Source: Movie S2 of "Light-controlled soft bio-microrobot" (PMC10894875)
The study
The authors use living cells of the single-celled, flagellated, photosensitive microalga Euglena gracilis as swimming microrobots, which they call "Ebots", and test how blue light from an LED (centre wavelength 450 nm) affects their swimming and shape. The whole field of view is illuminated.

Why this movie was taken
It is part of a comparison of swimming at low, medium and high light intensity. This one is the medium-intensity case (1000 lx in the text; no intensity is printed in the frames). Cells are natural, about 50 µm long and 9 µm wide, with no fluorescent marker described for this movie. Four panels in a 2 × 2 layout are labelled n = 3, n = 4 (top), n = 5 and n = ∞ (bottom); the paper does not define n. Three panels have a blue background and the n = ∞ panel is grey; the reason is not stated. The blue line is a drawn overlay of the cell's path, not a structure. Scale bars 50 µm; magnification is lower in the n = ∞ panel. No clock is printed and the frame interval is not given.

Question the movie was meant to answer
What path does a Euglena cell follow when swimming under medium-intensity light, and how does it compare between the four examples?

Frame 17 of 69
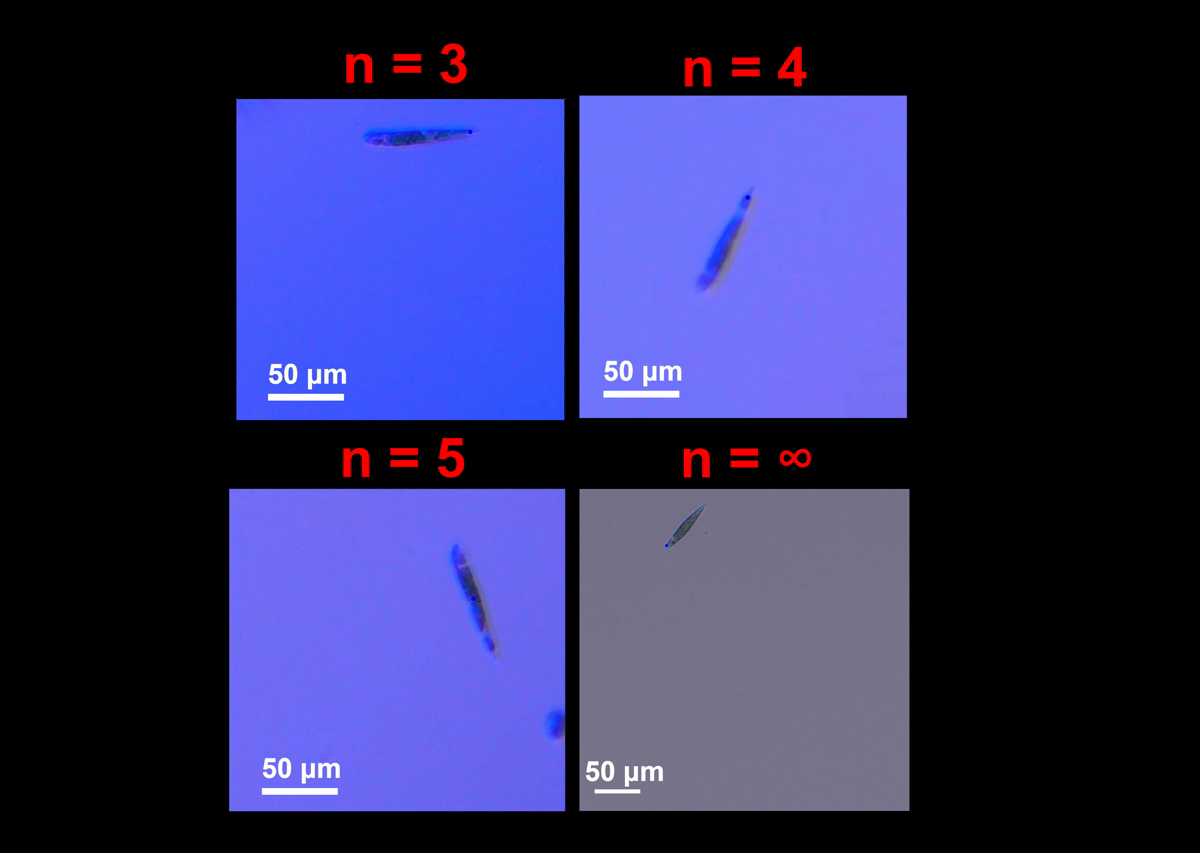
Each panel holds one *Euglena gracilis*, a single-celled alga that swims with one emergent flagellum at its front end. The beat both pulls the cell forward and rolls it about its long axis, about once per second in other work (PMC11588070), so in steady light it normally follows a narrow helix that averages to a straight course. Near the flagellar base lie the eyespot and a photoreceptor that probably contains a blue-light-activated adenylyl cyclase; cells in which that cyclase is knocked down lose the response to a step up in light (PMC13024336). Free-swimming cells trace polygons at roughly 500–1,500 lx (PMC11588070), which brackets this movie's 1000 lx. n is probably the number of sides, with ∞ a circle-like limit, but the paper does not define it.

For now, all four cells are slender, extended spindles, roughly 55–80 µm long by the scale bars, so their flexible pellicle is not contracting them into the rounded shape that strong stress can cause. Dark chloroplast-filled cytoplasm occupies the mid-body, with paler ends. The flagella are not resolved, so front and rear are uncertain, and one frame cannot show swimming. The n = ∞ cell may be receiving less blue light than the others: in the companion Movie S1 a similar neutral background goes with low light, or with the high-light LED being off.

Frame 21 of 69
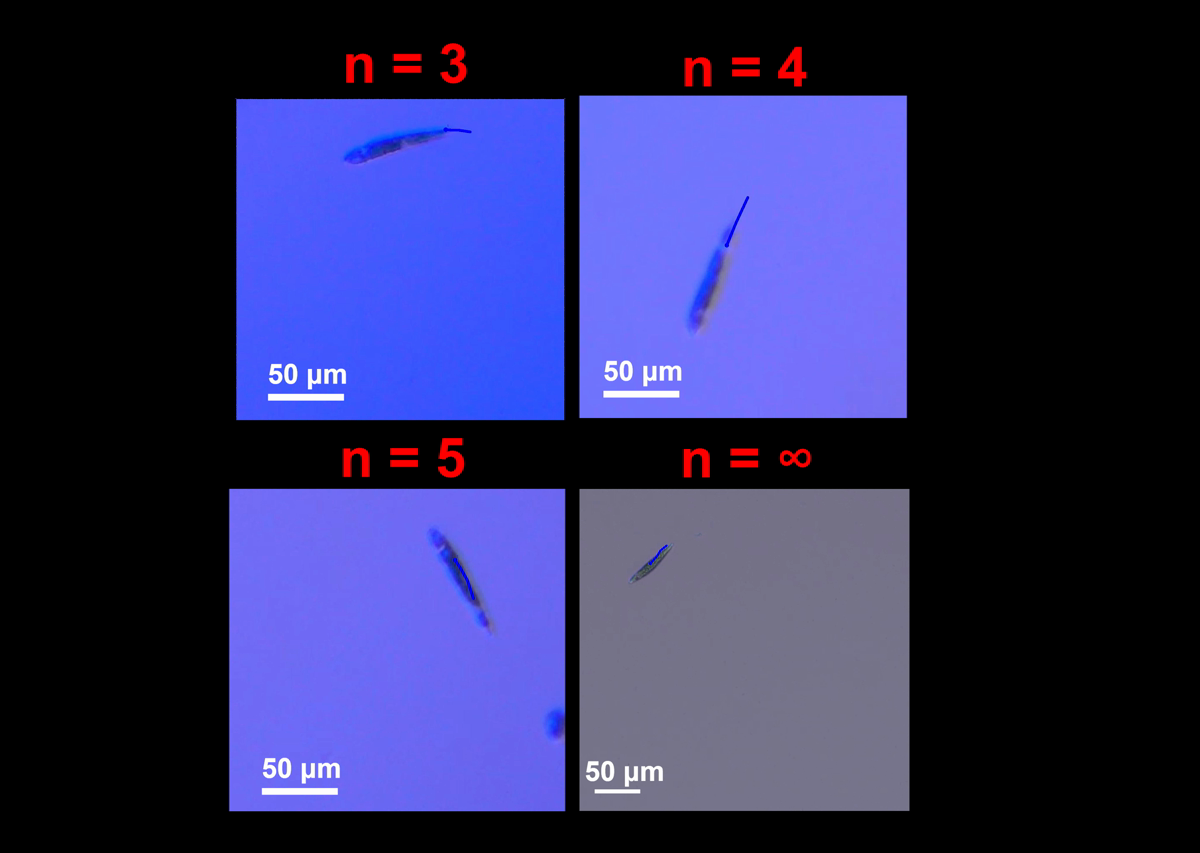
All four cells are now swimming forward, and they show which end is the front: in each, the end away from the drawn-out tail leads, as expected when a front flagellum pulls the cell. The n = 3 cell advances about 20 µm while its axis swings roughly 15° and its body arches slightly; the n = 5 cell turns less, about 8°, and the n = 4 cell runs nearly straight.

A more lopsided flagellar beat after blue-light signalling could produce such steering, but an arc of ordinary helical swimming would look the same over so short a stretch. The n = ∞ cell moves about one body length, its axis tilting steeper and then back, which fits rolling on a helix. No cell has made a sharp corner or rounded up.

The overlay's tip slides along the body in n = 5 and n = ∞, so its length and small kinks there are not exact measures of swimming.

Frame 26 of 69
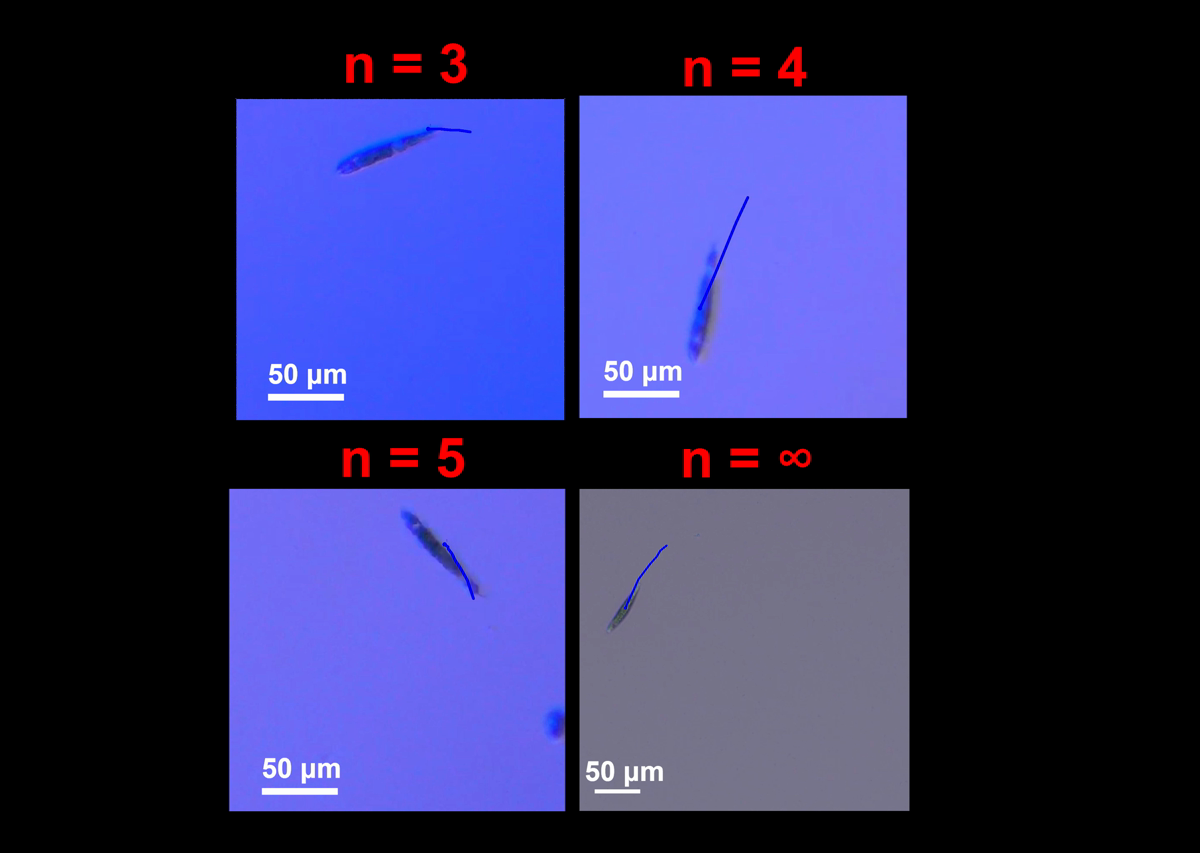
The three blue-panel cells now steer as they swim, and all swing in the same sense, counterclockwise as seen here. The n = 3 cell gains a further 8° or so while advancing only about 10 µm, so its turning is persisting. The n = 4 and n = 5 cells advance about 20 µm and rotate roughly 10° and 14°, mostly in a late swerve after swimming nearly straight. Such uneven turning could arise if rolling repeatedly changes the light reaching the photoreceptor and biases the flagellar beat during part of each roll, but a wobble on an ordinary helix remains possible.

The n = ∞ cell again covers about one body length. It tips steeply and then partly recovers, supporting helical rolling, although its path is also bending slightly. No cell has completed a polygon corner, and all stay extended, with no stress-like rounding.

The path marker also slides along the n = 4 body, so its long straight line overstates that cell's travel.

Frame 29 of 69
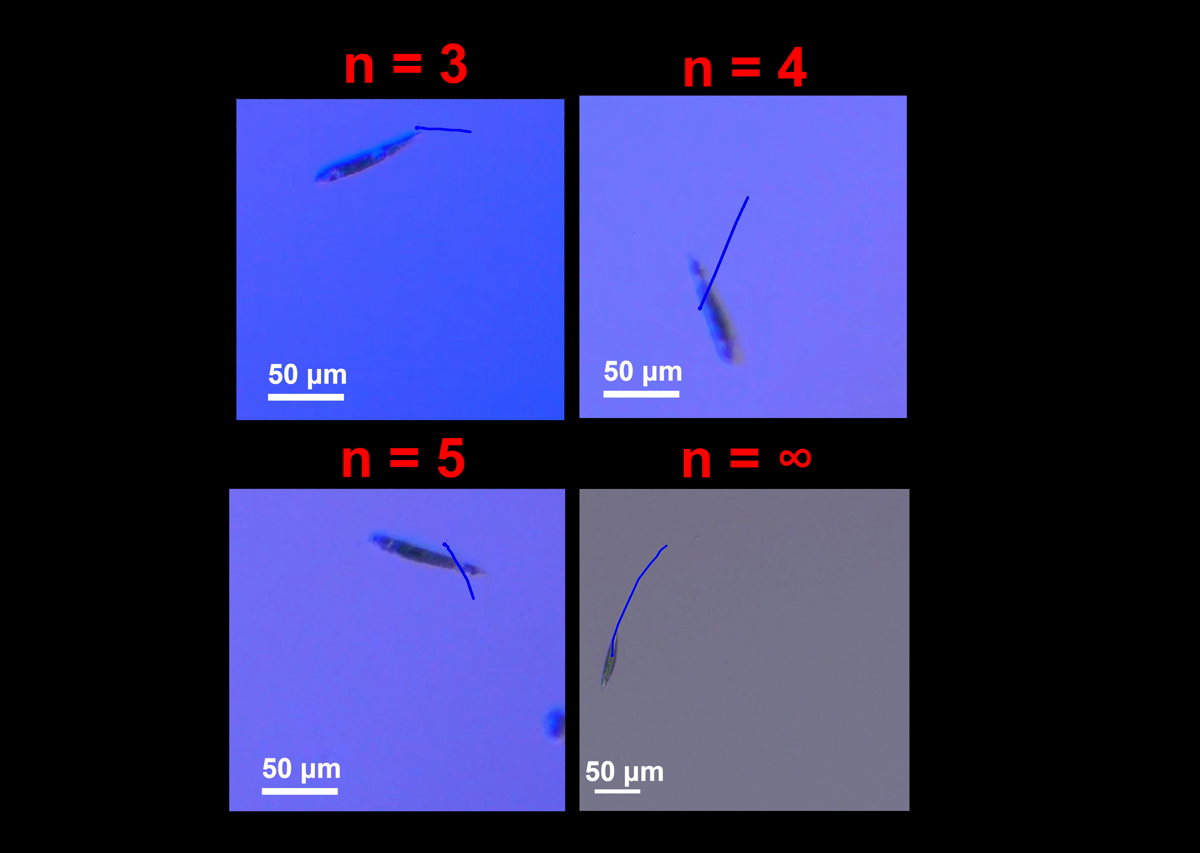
The n = 4 and n = 5 cells are now turning through what look like polygon corners, trading forward progress for rotation. The n = 4 cell swings about 30° counterclockwise while its centre moves under 10 µm; its front and tail sweep in opposite directions, so it pivots near mid-body. It turns about 15° in every distinct frame, and the apparent pause is an exactly repeated video frame, so the sideways drive looks sustained. The n = 5 cell turns about as far while advancing roughly 10–15 µm. In held cells the flagellum has separate beats for swimming and for turning, and each turning beat swings the cell by roughly 20° (PMC11588070); a few such beats could make this corner, although no beat is resolved here. A turn this large with so little travel makes the helical wobble considered earlier less likely.

The n = 3 cell mostly swims on, about 15 µm with little net turning. The n = ∞ cell still covers roughly a body length, tipping and partly recovering as its course bends into a broad arc: gentle bias on sustained swimming. Every cell stays extended, so bending or rounding of the body does not explain the turns.

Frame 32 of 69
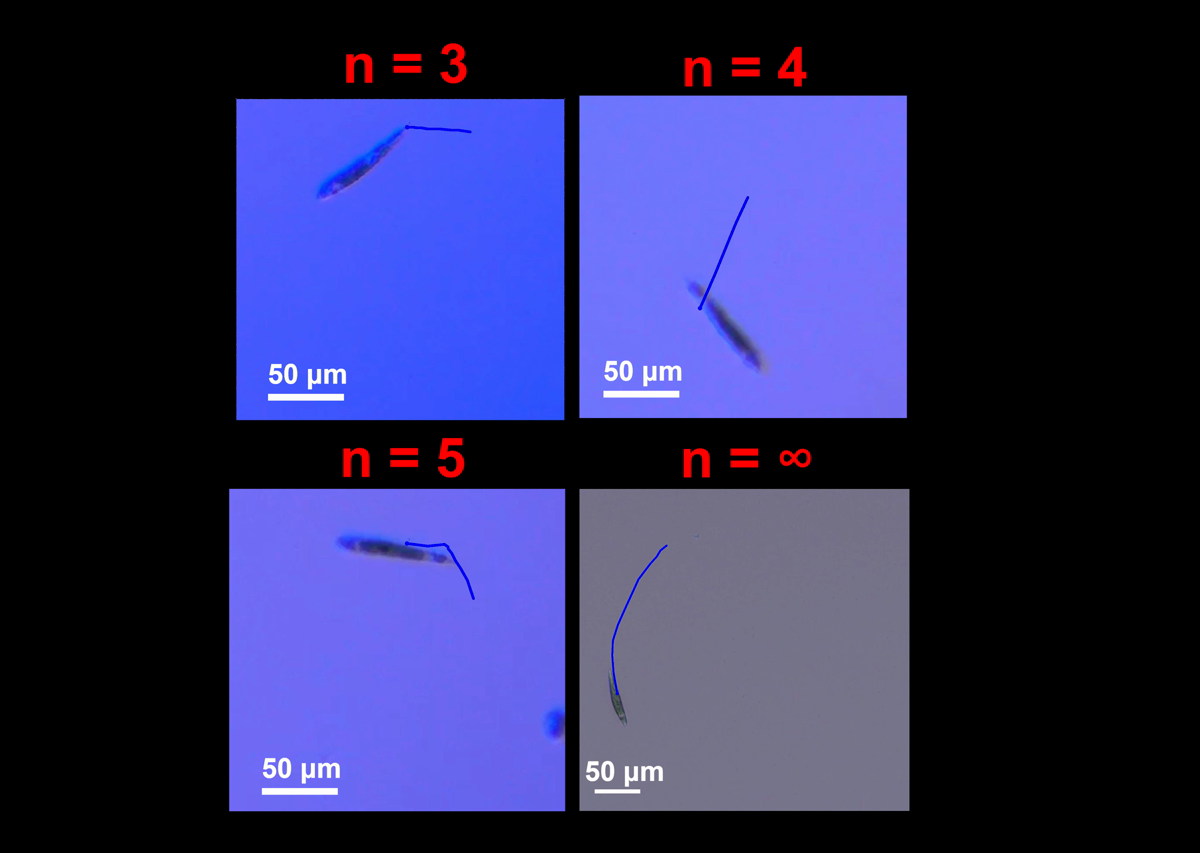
The four cells now sit at different points of the same counterclockwise turning behaviour. The n = 5 cell has left its corner: after a last swing of about 8° it holds its new heading and advances roughly 20 µm, so its beat is probably driving mainly forward again. The n = 4 cell swings nearly another 20°, nearly all in one step, then moves only about 5 µm along its new axis. The n = 3 cell is starting to pivot, rotating 10–15° while its centre moves only some 5 µm.

The n = ∞ cell turns about 30° while still covering roughly 40 µm, with its slender body bowed along the arc. Steering and propulsion therefore overlap here, which would make a circle instead of corners. Whether this reflects a weaker or merely more continuous flagellar bias cannot be seen.

The brief standstills in several panels are exactly repeated video frames, so they are not pauses in flagellar beating.

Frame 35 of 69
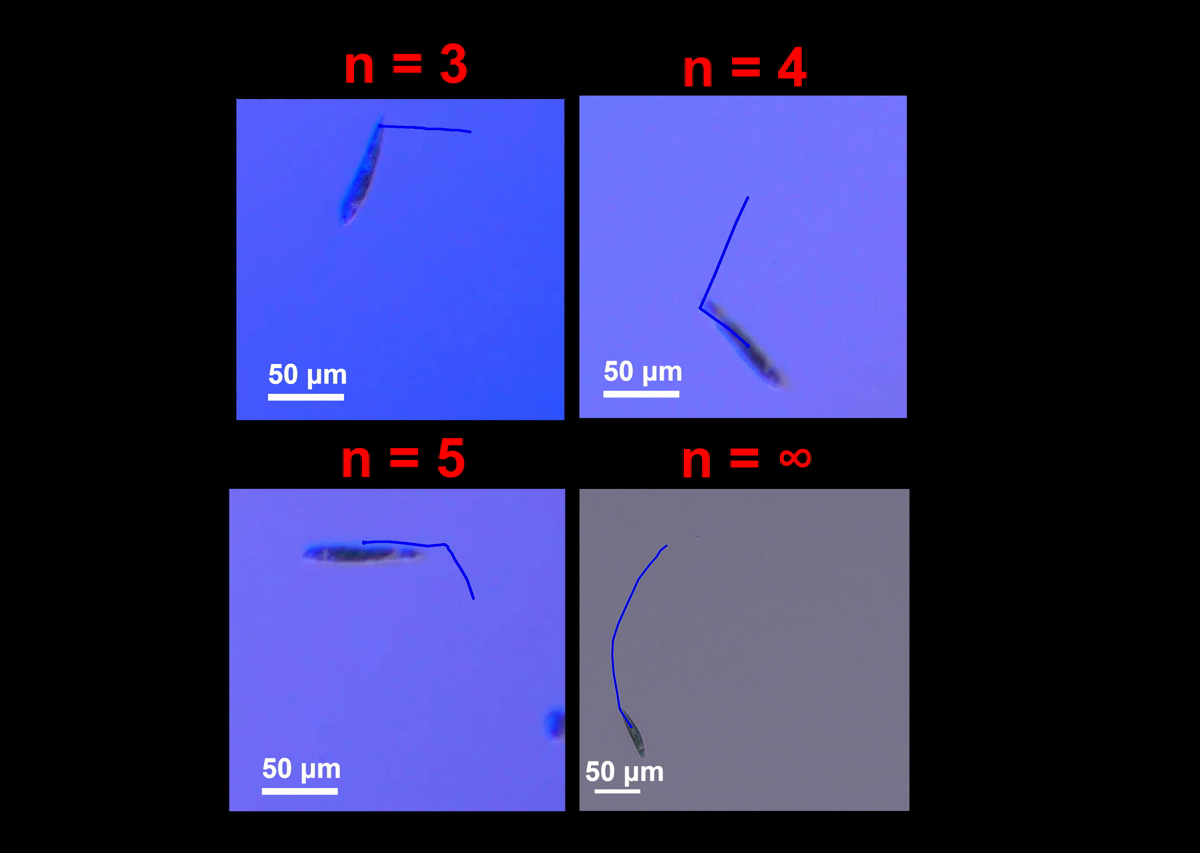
The n = 3 cell has now put nearly all its movement into turning, while the n = 4 cell has gone back to swimming. The n = 3 body swings about 30° counterclockwise, yet its centre shifts only some 5 µm: the front sweeps one way and the tail the other. The flagellum is therefore probably pushing mostly sideways at the front. The added line follows the swinging tail, so it is not forward swimming.

The n = 4 cell advances nearly 20 µm along its new axis and turns only 2–3°, which supports corner and side as alternating phases of beating, perhaps as the blue-light signal rises and falls. The marker slides from tail to mid-body, exaggerating this new side.

The n = 5 cell advances about 20 µm but rotates another 10° or so, so its side is gently curved. The n = ∞ cell travels some 40 µm, tipping back about 15° and then forward again by about as much: rolling wobble superimposed on its arc. All cells remain extended.

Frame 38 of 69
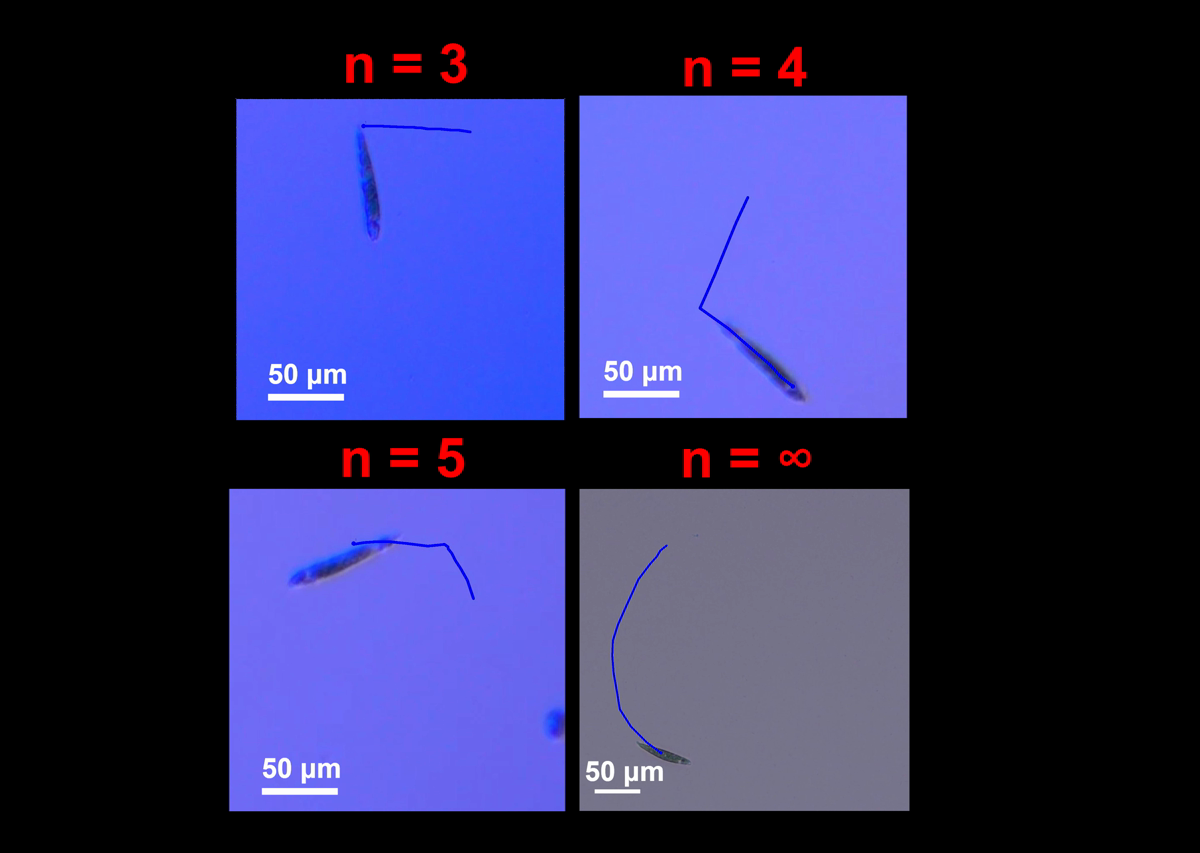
The n = 5 cell is now entering a second corner, so its turning recurs as an alternation of swimming and pivoting. It first advances while steering gently, then swings about 10° with its centre nearly still, the tail moving opposite to the front; over the interval it covers some 13 µm and turns about 20°. Repetition favours a flagellar beat that is periodically biased, perhaps by light signalling coupled to rolling, over one chance deflection.

The n = 3 cell pivots a further 27° or so for under 10 µm of travel, then pauses, possibly on a repeated video frame. Its axis is now roughly perpendicular to its first side, still short of the 120° turn a regular triangle needs. The n = 4 cell swims on about 15 µm, rotating only about 5°.

The n = ∞ cell turns about 40° over some 40 µm without tipping back this time, so its arc is tightening while propulsion continues. All cells stay extended.

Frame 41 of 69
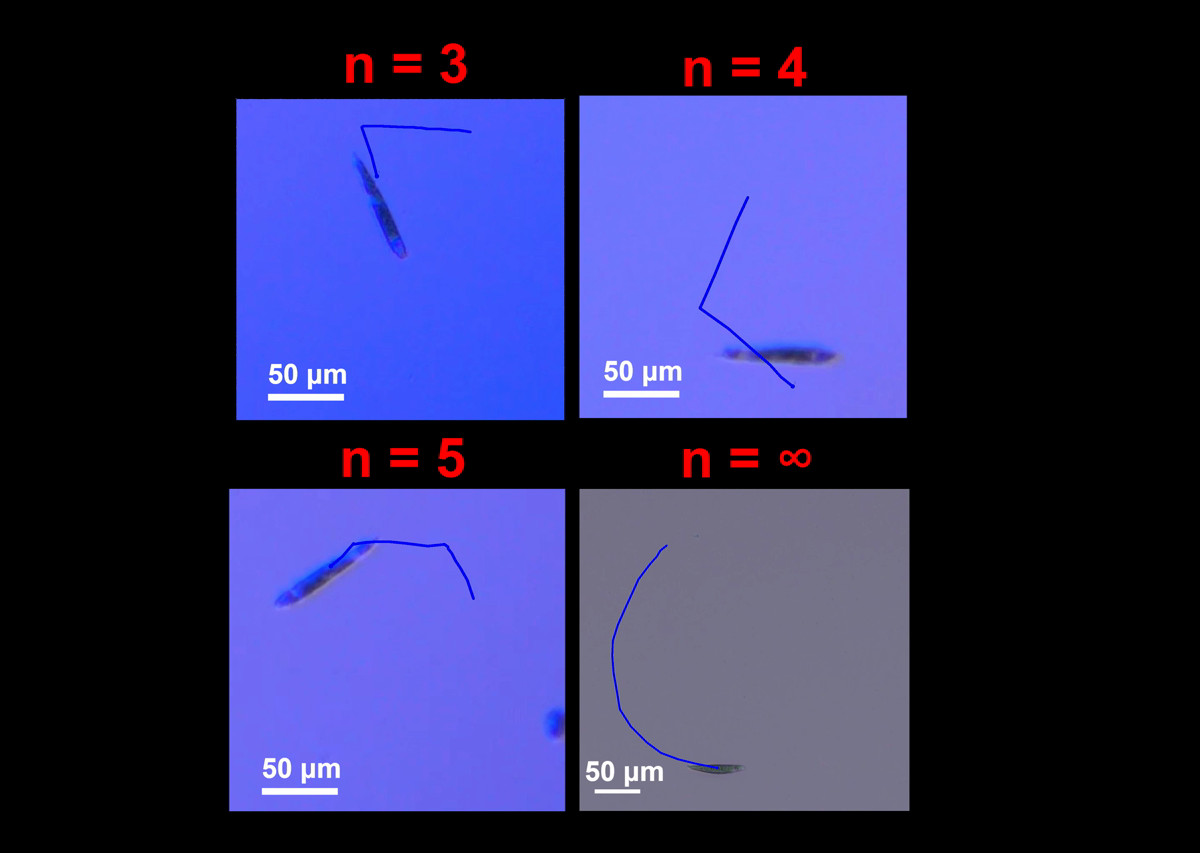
The n = 3 and n = 4 cells have swapped phases: n = 3 is swimming again, while n = 4 pivots into its second corner. It swings about 40° counterclockwise for roughly 10 µm of travel, the larger step first. With n = 5, a second cell now repeats the swim-and-pivot cycle. Between its two corners the n = 4 centre has travelled about 60 µm, close to the 50 µm or so that a *Euglena* swims in one roll in other work (PMC11588070). One corner per roll would therefore fit, although the roll, the beat and its light signal remain unseen.

The n = 3 cell advances about 15–20 µm while still turning 15–20°. Its heading is now roughly 110–115° from its first side, near the 120° expected of a regular triangle. The n = 5 cell turns about 8° early, then mostly swims, so its second corner is so far gentler than its first.

The n = ∞ cell travels about 60 µm, tipping back about 15° before turning about 35° forward. The rolling wobble therefore persists on its arc, and propulsion continues through the turn. All cells stay extended.

